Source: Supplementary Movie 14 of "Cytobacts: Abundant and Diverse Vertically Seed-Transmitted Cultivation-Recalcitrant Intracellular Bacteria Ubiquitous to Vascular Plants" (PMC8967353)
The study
The authors ask whether bacteria are present inside the cells of field-grown vascular plants, whether such bacteria can be cultured, and whether they could pass to the next generation through seed embryos. They use live bright-field microscopy, plating on bacteriological media and DNA sequencing.

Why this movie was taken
It accompanies the comparison of microscopy with plating for shoot-tip tissue. Shoot tips were surface-sterilized, rinsed and ground in filtered sterile water, and the homogenate was viewed live. The plant species in this movie is not stated in the available text. The general method is bright-field at 1000x under oil, unstained or with dilute safranin or crystal violet; which applies here is not stated. There is no fluorescent marker. Single panel, 640 by 480 pixels; the printed clock runs from 00:00:00 to 00:00:20, apparently 20 s. No scale bar is visible in the frames supplied.

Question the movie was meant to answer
What particles are present in the shoot-tip homogenate, how numerous are they, and do they move, and if so how?

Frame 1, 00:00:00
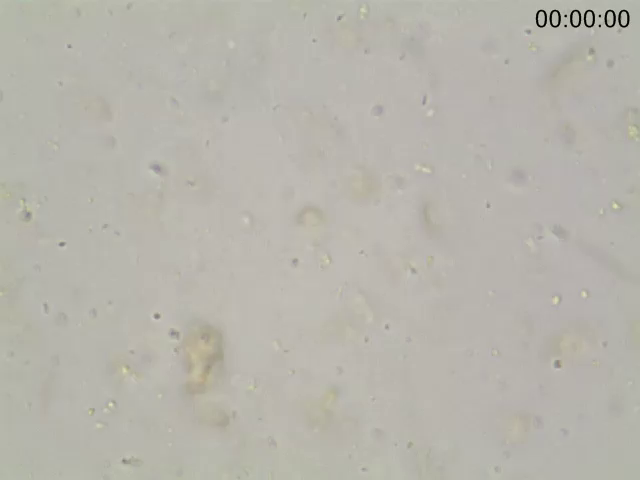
Grinding has broken open the cells of a shoot tip, the meristem and its young leaves, and mixed their contents into water. In the intact plant, thin-walled, cytoplasm-rich cells there divide and build new organs. Here, cytoplasm, plastids, mitochondria, lipid droplets, starch, wall fragments and any resident bacteria would share one suspension, and plant organelles would probably swell or burst in plain water.

The suspension is already crowded: well over a hundred compact particles, mostly round with a few short and elongated, lie singly, in pairs or in small clusters. They are far smaller than the yellowish-brown clump, probably aggregated plastid or cytoplasmic material, and the paler rounded bodies, which may be swollen plastids or membrane remnants. No intact plant cell is evident. Dark and bright particles need not be different kinds, because refractile bodies switch contrast with focal depth.

The small particles are compatible with cocci or short rods, but also with mitochondria, lipid droplets or plastid fragments; without a specific label, shape cannot decide. Surface sterilization makes surface microbes less likely but does not prove an intracellular origin. The movie now tests motion: independent directed runs would favour swimming bacteria, local jitter would indicate Brownian motion, and shared drift would indicate flow. This single frame shows none of these.

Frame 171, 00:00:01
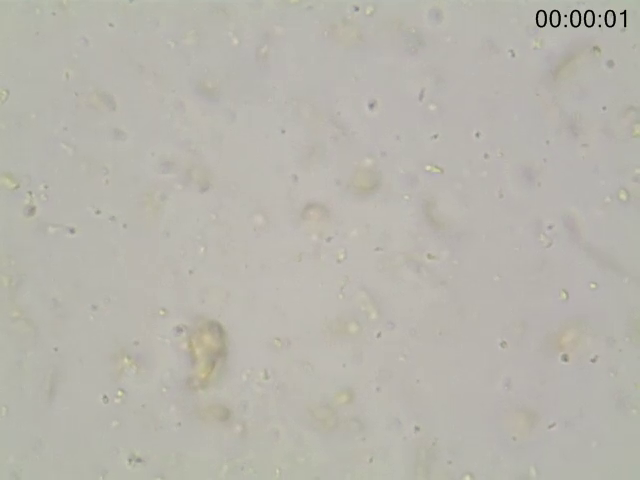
The homogenate behaves like a passive suspension during these first 1.7 s. The plant clump, the rounded bodies and many small particles drift a short way in the same direction, the small ones slightly farther, as expected from gentle flow under the coverslip; stage movement could contribute.

Independent displacements of about the same size are superimposed: many small particles wander by roughly their own width from the shared path, and close neighbours change spacing and orientation. The mean squared displacement nearly doubles each time the interval doubles, the signature of Brownian motion. Water molecules striking micrometre-sized bodies would move organelle fragments and non-swimming bacteria alike. I can follow no particle through a sustained directed run, although a brief or faint swimmer could be missed among so many similar dots.

Particles also move through the focal plane, or the focus itself changes. A dark particle beside the clump becomes bright while keeping its place, supporting the earlier caution that contrast does not identify kind. Small dark particles newly distinct in the upper field therefore need not mean multiplication, which takes far longer than a second.

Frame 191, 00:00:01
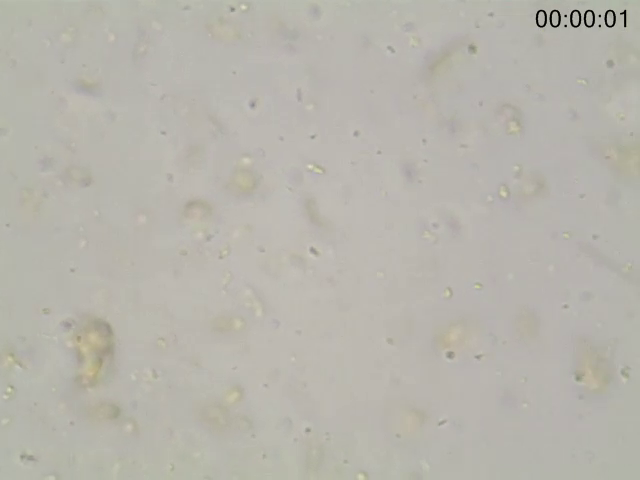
The homogenate is being carried bodily sideways, and passive transport outweighs any motion of the particles' own. The plant clump, the rounded bodies and the small bright and dark particles all travel together, by about a seventh of the field in 0.2 s, slowly at first and fastest at the end. The upper field gets slightly ahead overall but briefly falls behind the lower field midway. Liquid shearing steadily under the coverslip would not alternate in this way, whereas line-by-line camera readout during a change of speed would, so a stage shift is the likelier cause.

Neighbouring particles largely keep their spacing, including the two beside a rounded body and the one next to the clump, which may adhere to it. Independent displacements are small, compatible with Brownian motion, and I see no directed run. One dark spot near the upper edge stays fixed while everything else passes; it is probably dirt in the optics, not a cell swimming against the current. The irregular plant fragment and the particles entering the field are arrivals with the flow of the view, so a changing count says nothing about growth.

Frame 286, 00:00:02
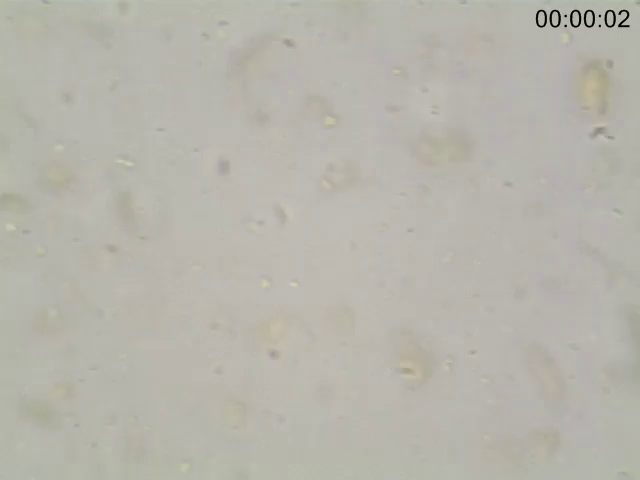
The homogenate comes to rest for most of this second, then is carried off quickly in the same direction as before. During the pause, the plant clump and rounded bodies hold position while small particles still shift: two neighbouring bright particles change their relative alignment but hardly separate. That is what Brownian jitter would do, and no particle makes a sustained run of its own, so I still see no evidence of swimming.

When transport resumes, small particles and large plant bodies move by almost the same distance. The pause, abrupt restart and near-uniform shift strengthen the case for stage movement.

Some particles keep their places beside plant bodies through the shift, including one next to a rounded body, so they may adhere or share a membrane remnant. The yellowish body that enters with dark particles alongside is probably plastid-derived. Fewer small particles are distinct now because fast movement smears them, not because they disappeared.

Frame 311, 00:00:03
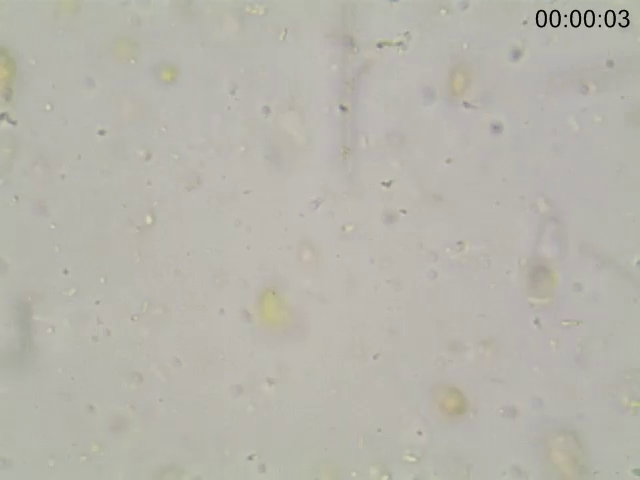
The homogenate is carried on in the same direction by about nine-tenths of a field width in 0.25 s, then slows almost to a halt in a fresh area just as rich in particles. Large plant bodies and small particles start and stop together, favouring stage movement. As the movement ends the lower field moves farther than the upper, the reverse of its beginning, which again fits line-by-line camera readout rather than sheared liquid.

More plant debris arrives: compact yellow-green bodies, probably pigmented plastids, and a faint straight strand with parallel edges, perhaps a wall fragment. A dark particle stays with this strand throughout, so it may be attached.

As blur clears, the small particles resolve as dots, short rods, V-shaped pairs and an irregular chain-like cluster. Bacteria could take these forms, but so could joined organelle fragments. I see no independent run, although transport this fast would hide weak swimming.

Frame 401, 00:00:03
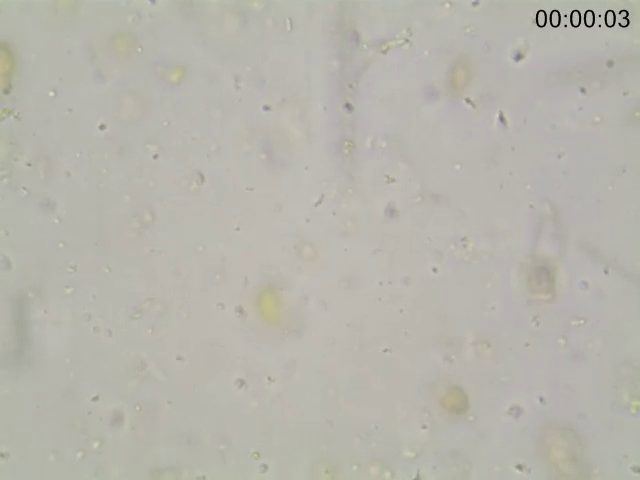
The suspension is now nearly at rest, so the small particles' own motion shows without much shared transport. The parallel-edged strand and large plant bodies almost hold their places, while small particles make short, unaligned displacements and some turn. This is the clearest sign so far of Brownian agitation: water molecules would jostle small bodies visibly and large ones hardly at all. I see no particle cross open liquid in a sustained run, so swimming remains unsupported, though non-motile bacteria would jitter just like organelle fragments.

A blurred, round dark particle below an orange-brown body becomes elongated and pointed, probably by tilting as it comes into focus. Nearby, a dark V-shaped group turns bright without changing place. Roundness in one view therefore cannot establish a coccus, and a slight focus change probably contributes.

The dark particle beside the strand shifts slightly but does not leave, suggesting loose attachment or simple proximity rather than rigid binding.

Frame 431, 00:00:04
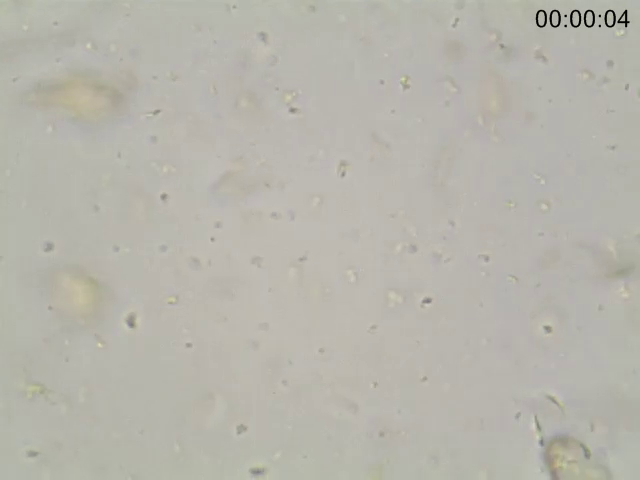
The shoot-tip homogenate rests briefly, is carried off quickly in the same direction as before, then slows into another particle-rich area without fully stopping. One dark particle keeps nearly the same spacing from a blurred yellowish plant body throughout the slowdown, although the two appear to lie at different depths. Liquid flowing under a coverslip would usually carry different depths at different speeds, so this further favours stage movement. The particles' transport therefore still gives no evidence of swimming, and I see no independent run; Brownian jitter is hard to judge while everything moves.

Small particles are abundant here too, as dots, pairs and irregular clusters, so they are not confined to one patch of debris. A granular, pale brownish plant body enters with slender dark particles beside it. These could be rod-shaped bacteria, but wall slivers or needle-like crystals are also plausible. Their closeness may mean adhesion or shared release from a broken cell, but does not show that they came from inside one.

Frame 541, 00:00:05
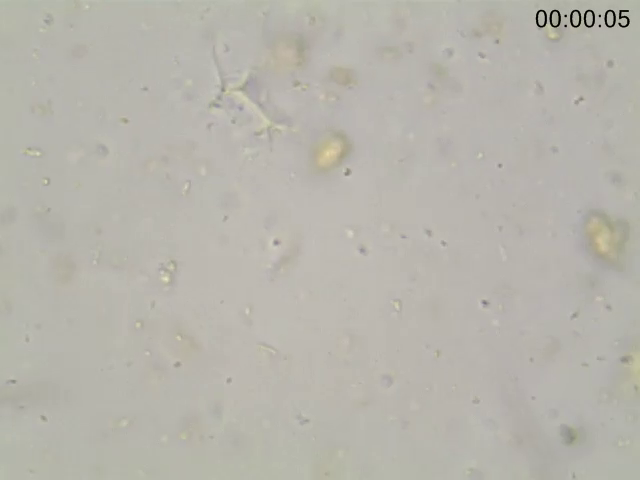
The homogenate is almost at rest for most of this second, so thermal agitation of the small particles shows again before they are carried off abruptly in the same direction as before. The whole field trembles back and forth slightly, but two neighbouring particles also shift relative to each other by roughly their own width. Brownian motion easily covers that distance, and I see no sustained run.

Both of those particles turn from dark to bright during the rest, as a small focus change would cause, so they have not changed in kind. The slender particles beside the granular plant body keep their spacing and angle, which favours attached or heavy fragments over freely swimming rods, though non-motile adherent bacteria remain possible.

The new area contains fewer crowded particles, compact yellow probable plastids and a thin, branched structure, perhaps torn wall from a junction between cells. Small particles lie around its arms, possibly caught there, but grinding could have brought them together.

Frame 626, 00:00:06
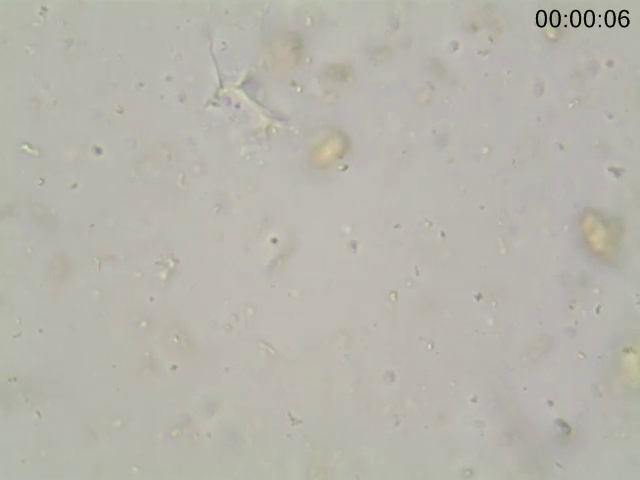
The homogenate stays almost at rest, so the particles' small motions can be compared with nearly stationary plant debris. The branched wall-like fragment and yellow probable plastids barely move, while several particles shift by a few of their own widths or less. A short, elongated one turns, and a Y-shaped group changes orientation, as Brownian agitation would produce.

Not all of this motion is independent. Three neighbouring particles shift together, keeping their spacing, while the nearby plastid hardly moves; particles just below them go a similar way. Stage movement alone would not explain that difference, so weak local flow probably carries loose particles past settled debris. I see no individual directed run, so swimming remains unsupported.

Two small dark particles remain between the arms of the branched fragment, weakly supporting the idea that it traps them. The particle beside the central plastid also stays close but brightens on one side. A round dark particle above the large dark body becomes distinct, probably by entering focus rather than by cell division.

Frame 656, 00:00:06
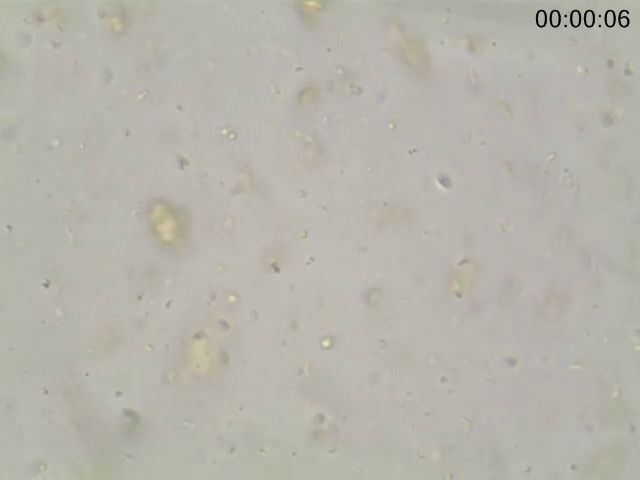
The homogenate is carried off in the same direction as before, quickest mid-way, then slows without fully stopping. The granular yellow body, the dark body and many small particles all travel nearly the same distance, with differences of about one particle width. Brownian jitter would cover that remainder, so I see no sign of swimming, though slow motility would be hard to detect during this transport.

Small particles remain abundant in the new area, including compact clusters and close pairs. Cocci could form these groups, but so could aggregated organelle fragments. One bright cluster looks like short rods while moving fast, then resolves into dots as it slows; motion smear made the rods.

A dark particle stays on the margin of the pale yellow body, probably a plastid or its remnant, and another plant body arrives with dark particles at its edge. The first is therefore probably attached or very close; neither is shown to be inside. A bright, round globule also arrives, possibly a lipid droplet, which could resemble a large coccus.

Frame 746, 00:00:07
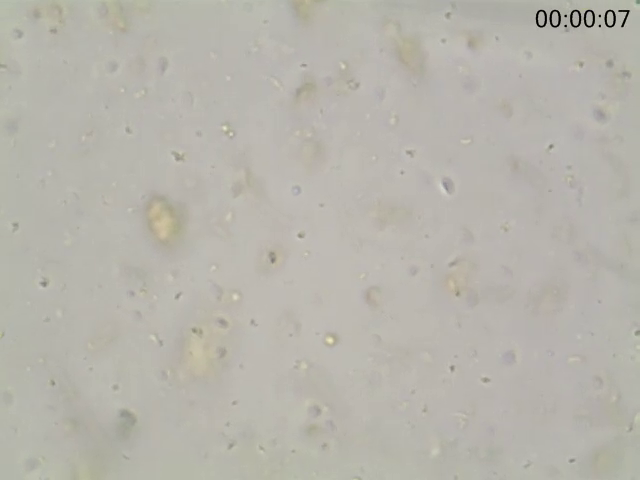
The homogenate stays nearly at rest, so loose particles can again be separated from those held by plant material. Three dark particles around the pale yellow probable plastid keep their arrangement as the body shifts slightly, which strengthens the case for attachment or entrapment in a shared membrane remnant. A loose, elongated dark particle just above this body shifts relative to it by about its own length, and the bright globule also changes position slightly. Brownian motion, perhaps with weak local flow, would cover these distances; I see no sustained directed run.

A paired dark particle at the lower edge of a faint brownish body moves over its middle and looks more compact. It may have turned or slid across a membrane remnant, but overlap in depth cannot show that it lies inside.

Several bright particles, including a short rod-like one, become dark nearly in place, so a small focus change probably explains the newly distinct dark dots better than arrival or division.

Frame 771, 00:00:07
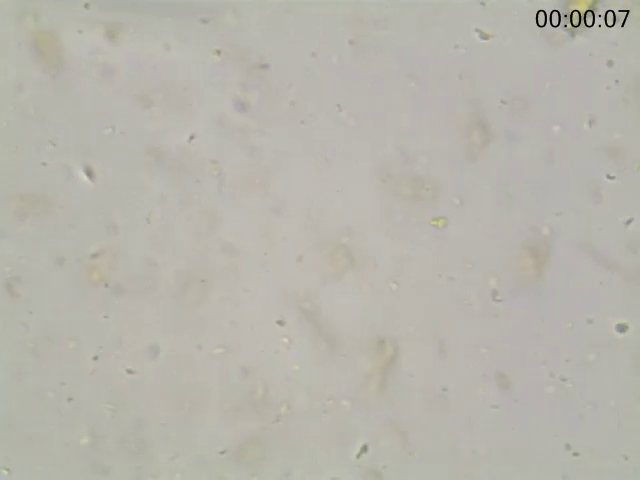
The homogenate is carried off again in the same direction by more than half a field, fastest mid-way and slowing strongly at the end. The blurred plant bodies and sharp small particles, probably at different depths, travel almost the same distance, so stage movement remains the better explanation. Two dark particles in the lower field nearly keep their spacing, any remainder fitting Brownian motion; I see no swimming.

Dark particles also keep their places at both ends of an orange-brown plant body. Because free particles keep their spacing too, I earlier gave too much weight to shared transport as evidence of attachment; only independent motion during rests can test it.

The area now in view looks less crowded, with pale granular bodies, probably plastid or membrane remnants, and a small, sharp yellow fragment, perhaps pigmented plastid material. A dark, elongated group holds its shape as it arrives; it could be joined short rods or aggregated debris. Uneven mixing or focal depth would explain the lower density.

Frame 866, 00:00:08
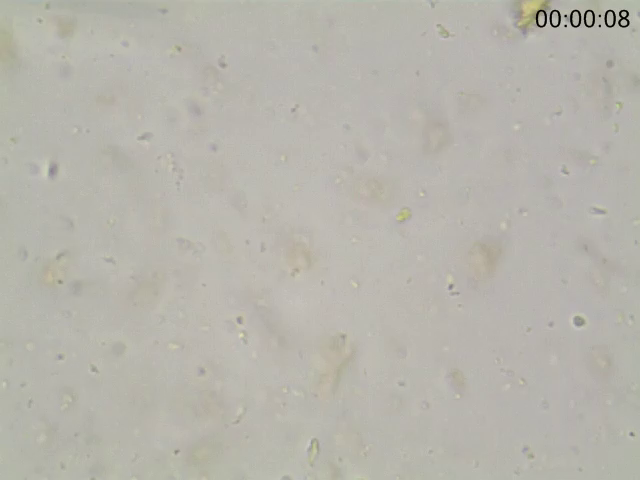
The homogenate shifts briefly in the same direction as before, then rests for most of this interval, allowing another test of independent motion. The globule and several large plant bodies stay nearly still, while the small yellow fragment and a slender rod-like particle beyond it both turn and drift slightly the same way. Brownian agitation explains the turning; the shared drift suggests weak local flow. I see no sustained run that would indicate swimming.

At the orange-brown plant body, the lower dark particle keeps its place, while the upper one appears to slide along the margin by about its own length. The lower may therefore be attached, and the upper is probably loose or tethered.

A blurred particle sharpens into a dark, round dot and then softens again, probably by crossing the focal plane. The dark, elongated group now shows one bright interior with a dark outline, so a single plant fragment or crystal looks likelier than the joined rods I considered earlier.

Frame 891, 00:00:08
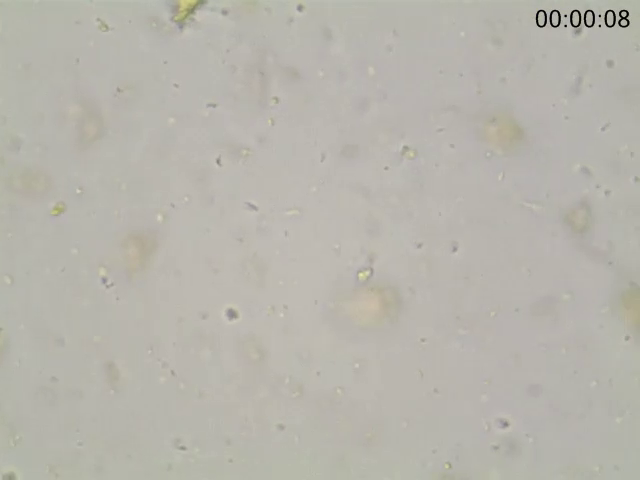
The shoot-tip homogenate is carried more than half a field in the same direction as before, slowly at first, fastest mid-way and slowing at the end without a full rest. The globule, the small yellow fragment, the blurred granular plant body and a slender dark rod all travel nearly the same distance despite their different focus, which again points to stage movement rather than swimming.

Small departures from this transport remain. The slender rod ends at a steeper tilt, as Brownian rotation would produce, with no run of its own. The bright and dark particles beside the granular body largely keep their arrangement, but nearby free particles do too, so attachment remains untested.

A pale rod-like particle is now clear near the dark one. They could be bacteria, wall slivers or crystals; depth alone may explain their opposite contrast. A large, pale yellowish body also arrives, probably a swollen plastid or remnant, with a compact refractile particle at its margin. Sharp focus on that particle while the body stays blurred suggests different depths, so they may only overlap.

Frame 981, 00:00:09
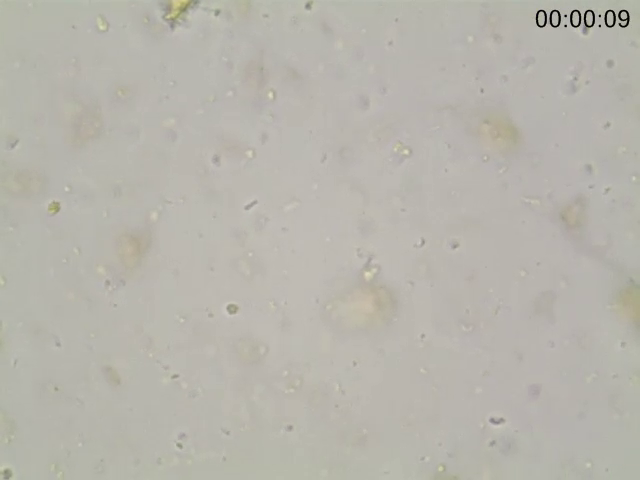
The homogenate stays almost at rest, and the slender dark rod gives the clearest view yet of rotation without travel. It swings steadily from one tilt, through horizontal, to the opposite tilt, while its centre hardly moves. Brownian torque would turn a micrometre-scale rod this way; a swimming rod would usually also advance. I see no sustained run, so it could be a non-motile bacterium, a wall sliver or a crystal.

The refractile particle beside the large pale body shifts slightly relative to it, and a dark, elongated part becomes visible above. The particle is therefore probably a loose composite that is turning, not one rigidly fixed to the body. Large blurred bodies creep slightly one way while the globule and two dark particles nearly hold their places, so weak flow or a focus-related shift remains possible.

The globule changes from a dark spot to a ring, and a compact dark particle in the lower field resolves into a curved rod. Focus change or tilting explains both better than growth or division.

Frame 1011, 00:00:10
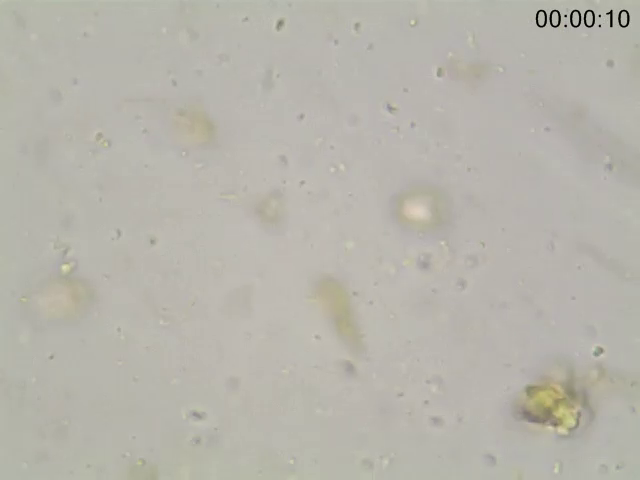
The shoot-tip homogenate is carried nearly half a field in the same direction as before, slowly at first, fastest mid-way and slowing again at the end. The large pale body, the triangular plant fragment and several small particles travel almost equally far, so stage movement still explains their transport. Two neighbouring dark particles change alignment by about one particle width with hardly any separation, which Brownian motion would cover; I see no swimming run.

The curved rod in the lower field now looks like a blurred oval with a pale interior. Its outline depends on focus or tilt, so the curve is weak evidence for a bacterium.

More plant contents arrive: a long, tapering yellowish fragment, a rounded body with a bright centre and darker rim, possibly starch or a lipid globule out of focus, and an irregular yellow clump, probably aggregated plastid material. Small particles lie between them, fewer in sharp focus than in the densest areas. Since grinding mixes everything, their position cannot reveal where they came from.

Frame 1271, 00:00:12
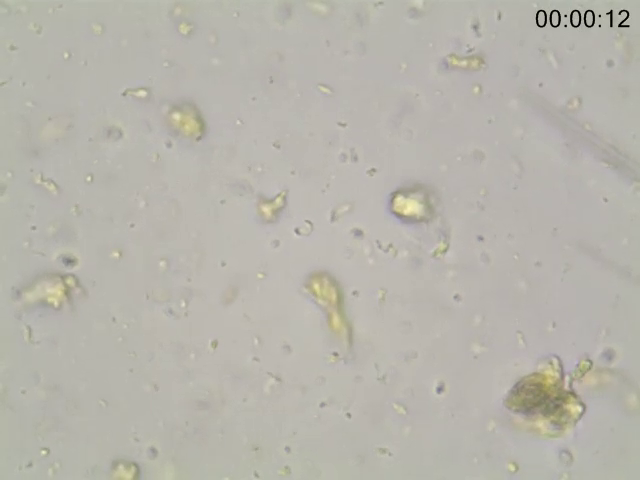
The homogenate stays nearly in place while the focus moves to another depth, slowly at first and mostly in the second half. This brings a layer of plant debris into view, probably material settled on the glass. The tapering fragment resolves into two refractile lobes, the triangular one into a forked piece, and the yellow clump into a finely textured mass with an elongated, jointed body beside it.

The body with a bright centre is angular, so a lipid globule now looks unlikely; starch, a crystal or a wall fragment fits better. The large pale body I called a swollen plastid is an irregular aggregate.

Small particles occur at this depth too, as dots, pairs, short rods and wavy chains, so any single focal plane undercounts them. Most cannot be matched across the focus change, so their appearance is neither growth nor arrival. One dark particle near the clump stays almost in place late on, and I see no directed run.

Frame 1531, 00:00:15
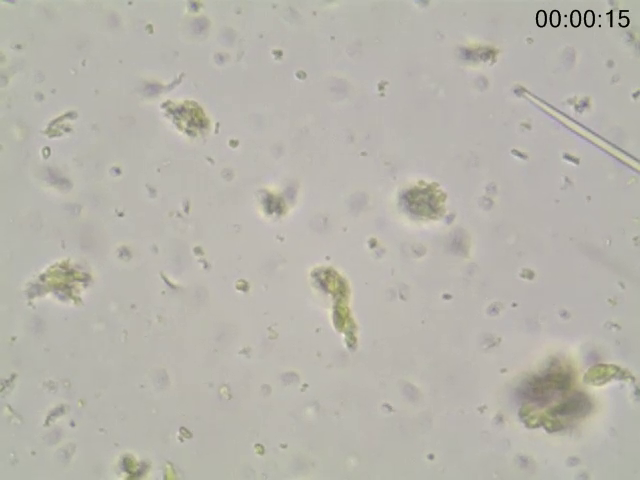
The homogenate rests almost in place while the focus keeps moving steadily through its depth, showing that the plant debris is layered. The large clump blurs above while granular pigmented lobes sharpen along its lower edge, so it is a thick aggregate, probably of plastid material. The angular body I thought might be starch, a crystal or a wall fragment resolves into a coarse, grainy aggregate, so plastid or cytoplasmic remnants now look likelier. A faint thread beside it reaches a cluster of granules for a moment on the way, perhaps a membrane or mucilage strand.

A faint streak becomes a straight, tapering needle with parallel edges, perhaps a calcium oxalate raphide, a broken plant hair or a wall fibre. Near it, two short, straight-sided rods come into focus. They nearly keep their spacing but tilt independently of each other, so they are separate bodies turning by Brownian rotation, not parts of one rigid fragment. They are good bacterial candidates by shape, but crystal fragments could look and turn the same way.

An elongated particle left of the clump changes from bright to dark and tilts while hardly travelling, as focus change plus Brownian rotation would produce. I see no sustained run, although particles leaving focus would interrupt tracking of any swimmer.

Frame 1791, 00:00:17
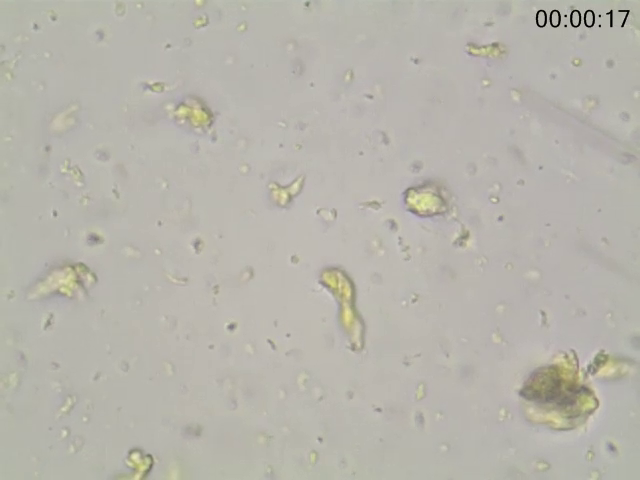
The homogenate stays in place while the focus turns back: it retraces the depths it has just crossed, quickly at first, and nearly stops by about 17 s at the level seen near 13 s. The debris therefore regains earlier outlines because the same layer is viewed again, not because it changes.

The needle fades to a faint streak. Of the two straight-sided rods beside it, one swings to a steeper angle on its own before both lose definition. They lie near the needle's depth, which neither favours nor excludes crystal fragments, but they are free to turn.

The large clump again shows flaky edges, as stacked wall or plastid fragments would. The grainy aggregate near the middle regains a continuous outline, but focus can create such a rim, so it need not be an intact plastid. The faint thread to a cluster of granules reappears in the same place as on the outward pass, so a real strand, perhaps membrane or mucilage, looks likelier than a focus effect.

A dark, spindle-shaped particle turns bright without travelling. Once focus settles, a short elongated particle above the clump tilts and swings back, and small dots shift slightly while aggregates hardly move. Brownian agitation explains this; I see no directed run.

